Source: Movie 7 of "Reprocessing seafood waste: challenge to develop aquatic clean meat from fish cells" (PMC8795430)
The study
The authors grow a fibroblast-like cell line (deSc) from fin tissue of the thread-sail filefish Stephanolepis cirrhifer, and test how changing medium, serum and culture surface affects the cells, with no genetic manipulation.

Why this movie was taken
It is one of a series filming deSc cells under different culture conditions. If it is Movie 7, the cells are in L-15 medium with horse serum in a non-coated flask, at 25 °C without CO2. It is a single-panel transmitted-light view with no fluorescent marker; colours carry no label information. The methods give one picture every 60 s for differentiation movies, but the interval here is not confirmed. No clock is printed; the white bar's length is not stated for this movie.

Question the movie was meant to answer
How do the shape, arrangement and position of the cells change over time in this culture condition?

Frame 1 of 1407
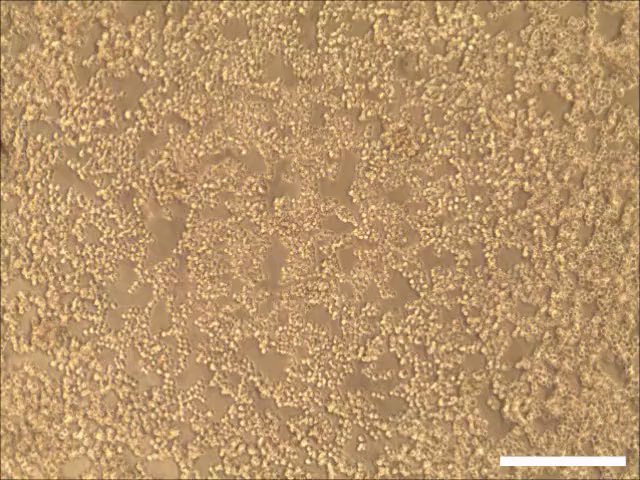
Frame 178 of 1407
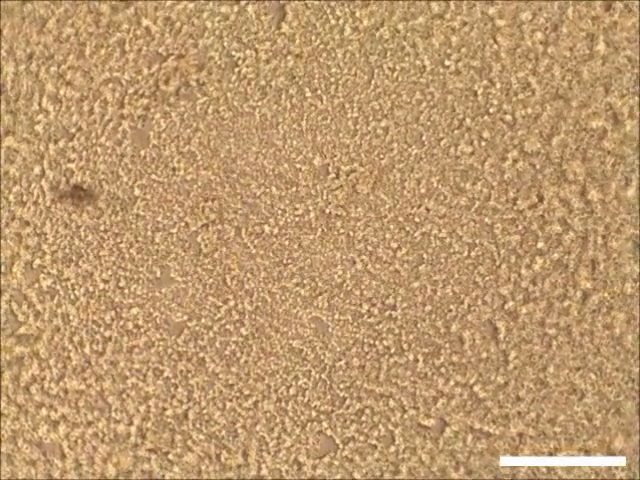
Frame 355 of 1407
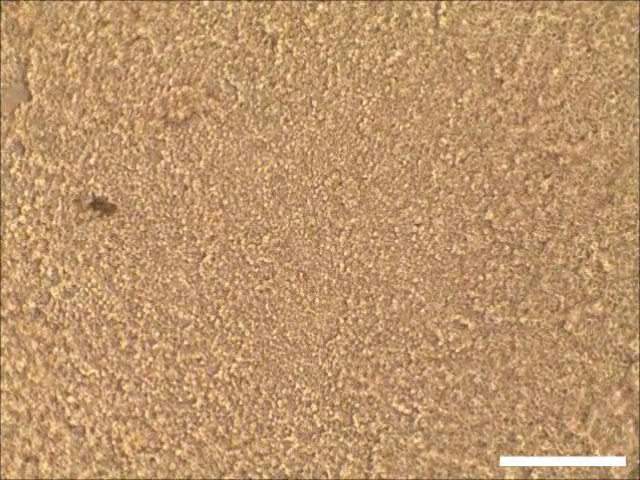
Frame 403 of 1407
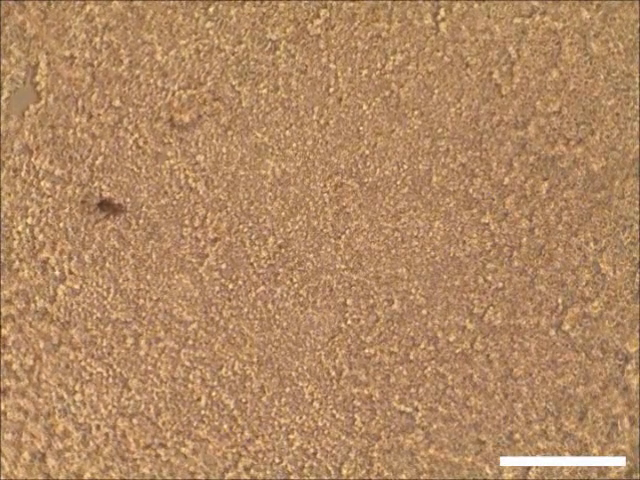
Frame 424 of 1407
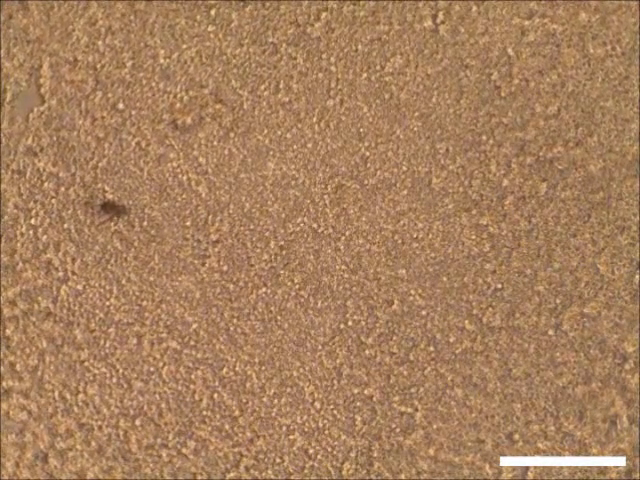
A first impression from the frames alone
Early even convergence may be rounded cells sliding down a curved floor rather than a linked sheet contracting. Frames: the cells begin as round beads in chains with gaps, much like a dense fresh seeding on a poorly adhesive surface. They converge in proportion to distance from the middle, fastest first. Profiles near the side margins look coarser and softer than in the middle, and this coarse zone stays near the margins while the cells travel inward through it. Established physics: on a shallow bowl the slope rises in proportion to distance from the bottom, so settling alone could give an even, proportional convergence without mechanical linkage. A higher margin would also be out of focus. Inference: the early phase could be aggregation by settling, with cohesion and contraction taking over later, when ridges and peeling appear. This challenges the notes' claim that even convergence proves linkage from the first frames, and reopens which culture condition the movie shows.

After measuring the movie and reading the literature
Fish cells gather coherently, possibly in a bowl
In one movie, rounded fish fin cells gather evenly toward one point while keeping their neighbours, and later all 32 loose bodies that clearly move travel toward the same mass, so the floor may be bowl-shaped, but cells sliding one by one do not explain the early shrinkage.

Do these cells shrink together because they pull on one another, or because each rolls to the bottom of a bowl? The vessel's profile is not known, and no fixed-cell or contraction-block control exists, so cause stays inferred from one movie.

What is seen: rounded cells in chains, with gaps over about a tenth of the central region, converge on a nearly fixed point. Inward speed rises almost in proportion to distance, and the rate falls tenfold by frame 322, when the area is a third of its start. A coarser margin stays put while cells pass through it; a raised margin or a curved field of focus would both do this.

The best evidence for a bowl was not on the first reader's list. Once the disc edge enters the view, loose bodies lie outside it. Of 53 tracked, 32 move more than 3 px, and all 32 go inward, in every corner. Larger bodies go faster, and three followed by eye join the rim. The other 21 barely move and show no direction. A concave floor predicts inward, size-dependent travel; bottom convection or unseen strands could also give it.

Yet the early phase is not independent sliding. Neighbouring patches hardly move relative to each other up to frame 178. One dark body four cells wide travels with the cells. At matched places, none of 53 late loose bodies is as fast as the cells of frames 4-25, and one of 53 beats frames 25-61. Shrinkage goes far beyond closing the gaps, and no jam spreads from the middle. Against this reading, by frames 211-322 the cells have slowed so far that 22 of 53 loose bodies are faster, so speed excludes sliding only early; changed stickiness is possible; and coherence is not proof of tension.

I infer a coherent raft, possibly helped by weight and compacted by cohesion or contraction. Movies 6 and 7 are different recordings with local clustering only, so this file is most likely Movie 8, described as a multilayer freed at its edges in a flask; Fig. 6 shows a flat flask. Rounded cells with gaps and a 1 cm bar fit that poorly.

Both ingredients are known: fibroblasts falling down curved wax, released sheets contracting isotropically, concave wells collecting satellites. The result is mainly a caution about what this movie shows.

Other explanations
(a) Linked sheet contracting on a flat floor after edge release, the paper's account of Movie 8. For: affine flow, neighbour retention, rolled rim, NIH-3T3 precedent; Fig. 6 shows a flat flask. Against: 32/32 moving loose bodies go inward, larger faster; frame 1 looks like rounded cells with gaps, not a confluent multilayer. About 0.25 as a full account.
(b) Individual cells settling down a bowl, the first reader's strong form. For: loose bodies, proportional flow, speed overlap after frame 121. Against: coherence, 0/53 early speed match, carried body, compaction. About 0.1.
(c) Flat floor with inward bottom flow, e.g. lamp-driven convection. For: gives inward loose bodies from all sides, and taller clumps may go faster in shear. Against: little direct evidence; 21/53 still bodies could be stuck under either view. Not excluded, about 0.2.
(d) Clumps pulled by unseen strands. For: a strand at the right rim and tails on clumps. Against: nearby singles lag; all four corners involved. About 0.1.
(e) Lens field curvature makes the coarse margin. Not excluded; texture alone does not show floor shape.
(f) Main is Movie 6 or 7. Rejected: both opened, both different. Movie 8 by elimination and content (inference).

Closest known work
Nearest: PMC11527855 (opened). Curved paraffin wax; fibroblasts fall from a sloped movement zone to an aggregation zone and form sheets, or spheroids when steeper. Same: gravity on a curved poorly adhesive floor gathers fibroblasts. Differs: human cells, known geometry, no flow field; slopes below about 27 degrees moved few cells.
PMC13274700 (opened): NIH-3T3 sheets cut at the perimeter contract isotropically, by 0.66-0.69 per axis on plain PDMS. Same: coherent isotropic shrinkage. Differs: mouse, flat slab, confluent sheet.
PMC10419262 (opened): concave agarose wells give one central aggregate, flat wells scattered clusters; some satellites drift to and fuse with the parent, most in some conditions do not. Differs: tumour cells.
Seen as search openings only: PMC3599259 (keratinocyte sheets contract in suspension), PMC7787963 (fibroblasts aggregate on flat low-attachment wells).
Left as new: only the measured near-affine flow and inward loose-body tracks in this one fish-cell movie.

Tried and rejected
First disc mask filled the frame and found no particles; fixed in a check. Checks and part of 41 stopped on script errors; the full test is a check. Co-moving correlation fell to 0.11 by frame 61, but rigid beads in shrinking space lower it anyway; replaced by local relative displacement. The darkest-point rim radius jumped between two dark lines, so rim speed is not used. Block matching from about frame 1000 gave erratic centres, so late centres are not used. Late small tracks may include static texture. An earlier claim that early cells outrun late loose bodies 'three- to tenfold' is narrowed to frames 4-61. No other report of this line found.

